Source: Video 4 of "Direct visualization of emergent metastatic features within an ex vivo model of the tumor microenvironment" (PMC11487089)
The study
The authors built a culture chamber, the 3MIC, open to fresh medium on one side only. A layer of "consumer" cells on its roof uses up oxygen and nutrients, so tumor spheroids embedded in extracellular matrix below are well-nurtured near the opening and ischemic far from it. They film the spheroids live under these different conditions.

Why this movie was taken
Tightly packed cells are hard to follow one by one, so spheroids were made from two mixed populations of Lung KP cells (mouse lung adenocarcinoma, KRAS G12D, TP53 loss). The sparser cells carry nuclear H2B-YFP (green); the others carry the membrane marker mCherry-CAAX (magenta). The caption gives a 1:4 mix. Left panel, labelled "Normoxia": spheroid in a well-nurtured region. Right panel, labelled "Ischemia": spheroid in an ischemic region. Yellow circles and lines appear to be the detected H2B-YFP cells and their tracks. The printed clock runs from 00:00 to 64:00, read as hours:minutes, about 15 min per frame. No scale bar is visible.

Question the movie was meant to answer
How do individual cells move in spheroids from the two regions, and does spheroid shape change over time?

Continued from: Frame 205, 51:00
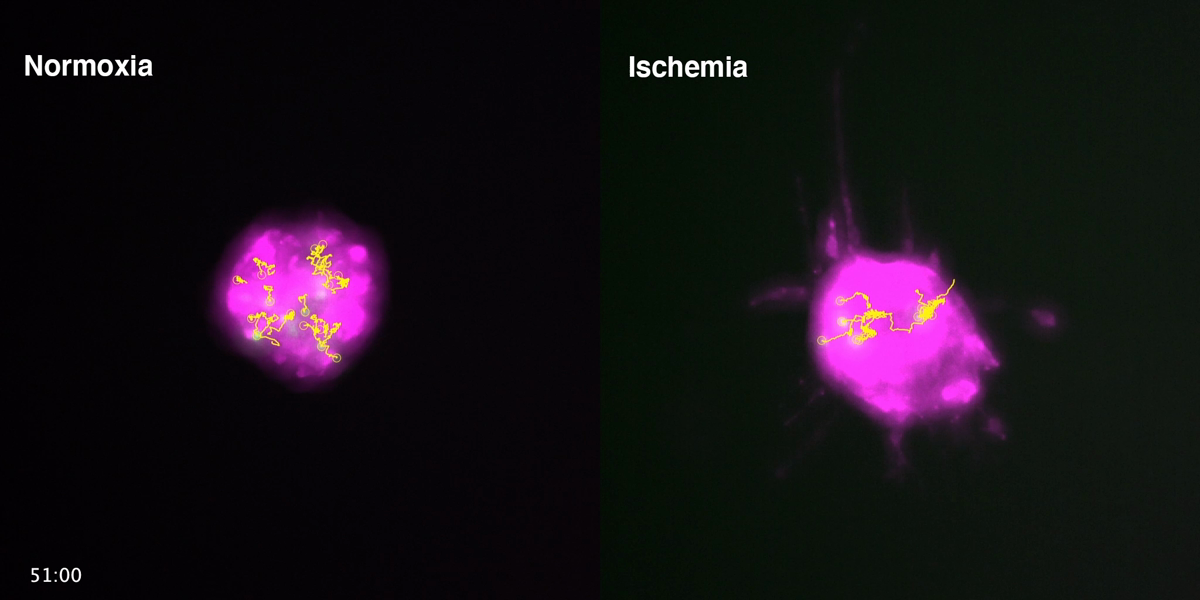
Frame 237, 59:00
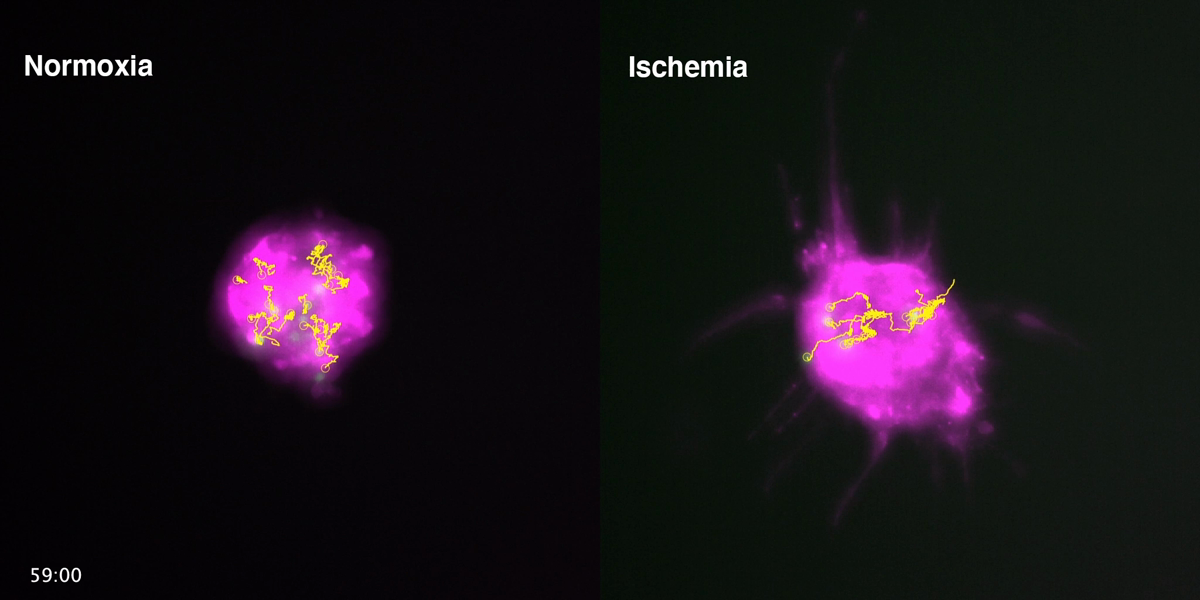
Tumor cells in the ischemic spheroid are pushing out new invasive fronts, while the possibly detached cell remodels rather than travels. By about 55:00 its compact body regrows an outward mCherry-CAAX process, and by 59:00 it is a spindle with a faint inward link. Since its body follows the spheroid's slight drift instead of advancing, it may still be tethered, so detachment is less certain.

The cell that had carried the fork shortens and is drawn against the body by about 54:00, joining bright bodies at the strand bases. The separate thin strand just outside it thickens and lengthens until about 57:00, then breaks into spots, suggesting retraction or beading. The opposite lateral strand lengthens early and persists, thin spikes lengthen below the rim nucleus, and the lower strand grows late into an oblique branch. Below the dim lobe, the swelling draws back toward the mass, so the outward movement I suggested was at least partly reversed. The lobe becomes more speckled, and the body's saturated mCherry area falls by about a third while the well-nurtured one barely changes. Thinning, cell damage or focus could explain this dimming.

The rim nucleus mostly follows drift. In the well-nurtured spheroid a small, blunt mCherry bulge emerges by about 55:15. An H2B-YFP nucleus appears at its neck in one step at 57:00, probably unmasked or brought into focus rather than newly arrived. No long strands form.

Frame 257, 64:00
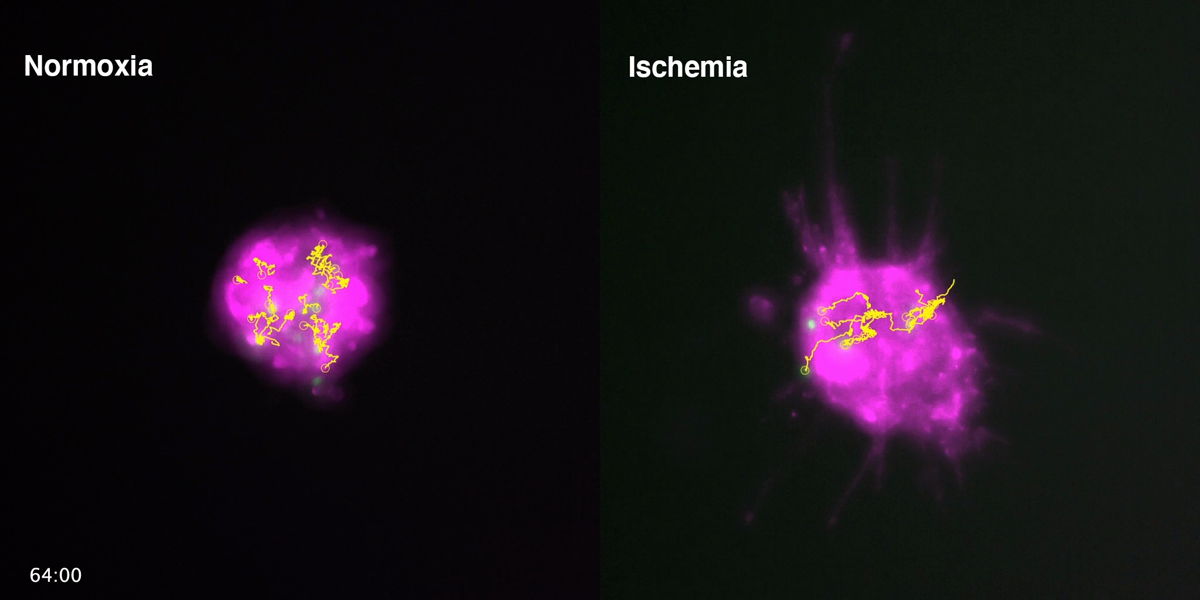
Tumor cells in the ischemic spheroid are still turning over their invasive fronts, and one now stands apart from the mass. The lateral mCherry-CAAX strand opposite the dim lobe collapses by 60:45 into an elongated body with a gap behind it, then rounds up by 62:15 and barely travels. This cell probably lost its grip and contracted. Detachment, preparation for division or early death all fit, and a faint tether could remain.

The earlier detachment candidate now looks like a shortened strand reaching back toward the body, so it was probably still tethered. The outer process that had broken into spots regrows, so its beading was not terminal. Two upper strands and one lower strand also lengthen. The body keeps dimming, its saturated mCherry area falling by more than a third since 59:00 against about 15% in the well-nurtured spheroid, so its cells may be spreading thinner or failing, or leaving focus.

One H2B-YFP nucleus brightens and moves toward the flank from 62:15, leaving behind its circle, which no longer follows it. It may be escaping mCherry masking, or its chromatin may be condensing.

The well-nurtured spheroid ends cohesive, with only its blunt bulge. Across 64 hours, ischemia accompanies protrusive, partly reversible invasion, though one spheroid per condition and few tracks cannot establish faster motility.

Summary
Lung KP cells in a spheroid balance mutual adhesion against actomyosin-driven movement and grip on the matrix, while local oxygen, nutrients and waste probably shift that balance. At 00:00 both spheroids were compact. Through 12:30 cells rearranged and both outlines widened, with proliferation probably only part of the cause; one ischemic cell crossed between flanks.

The ischemic spheroid then extended mCherry-CAAX processes into the matrix from about 16:30, on several sides by 28:30. The longest persisted, while others retracted, forked or regrew, notably from 39:00 to 47:00, suggesting repeated gain and loss of grip. Its dim lobe became ragged from about 36:30, as if adhesion loosened there, and its body dimmed after about 51:00, much more than the well-nurtured one. One strand collapsed into a rounded, apparently separate body by 62:15; earlier detachment candidates stayed near or reconnected. By 64:00 strands radiated from much of the body.

The well-nurtured spheroid stayed cohesive and widened little after 36:30. Its nuclei mostly jittered locally, and its outline became less smooth late, with a blunt bulge from about 55:15 but no long strands.

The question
The movie answers partly. Shape change is clear: the ischemic spheroid goes from an ovoid clump (00:00) to early extensions (20:30), many strands (44:30, 47:00) and a spiky mass (64:00), its body lengthening toward the dim lobe, while the well-nurtured one enlarges and only bulges late. In the study's companion movies, well-nurtured spheroids also send out a few strands, so the difference is probably one of degree.

Individual movement is less clear. Well-nurtured nuclei mostly take short, confined paths, with some longer early ones. Ischemic nuclei include one early crossing and later moves toward one flank, partly spheroid drift. No tracked nucleus visibly enters a strand here, although nuclei of another ischemic spheroid in the companion density movie do spread outward. Few tracks, circles that stop following nuclei late, mCherry masking and one spheroid per condition prevent a firm speed comparison or attributing the difference to ischemia alone.

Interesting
1. Ischemic strands retract and regrow (39:00 to 64:00), so invasion may be repeated probing rather than steady escape. Other cancer spheroids extend long protrusions that also retract and are replaced, and that pull on collagen through myosin II [PMC10605924]. I am fairly confident of the turnover, less of its cause, since focus may contribute. Three-dimensional imaging with an actin reporter and labelled matrix, with and without myosin inhibition, would test it.

2. The long nuclear crossing ended by 12:30, before strands appeared, and tracked nuclei stayed mostly local as strands grew. Internal mixing and invasion may therefore be separable. Confidence is low, with so few tracks and the companion spheroid's nuclei moving out. Tracking every nucleus in many spheroids, corrected for drift, would test this.

3. The lobe already dim at 00:00 later became ragged and speckled. It may have held less adhesive or stressed cells from the start, though strands also arose elsewhere and the rest of the body dimmed late. I am confident of the location, unsure of the cause. An E-cadherin reporter plus hypoxia and death sensors could separate weak adhesion from damage, and returning medium could test reversibility.

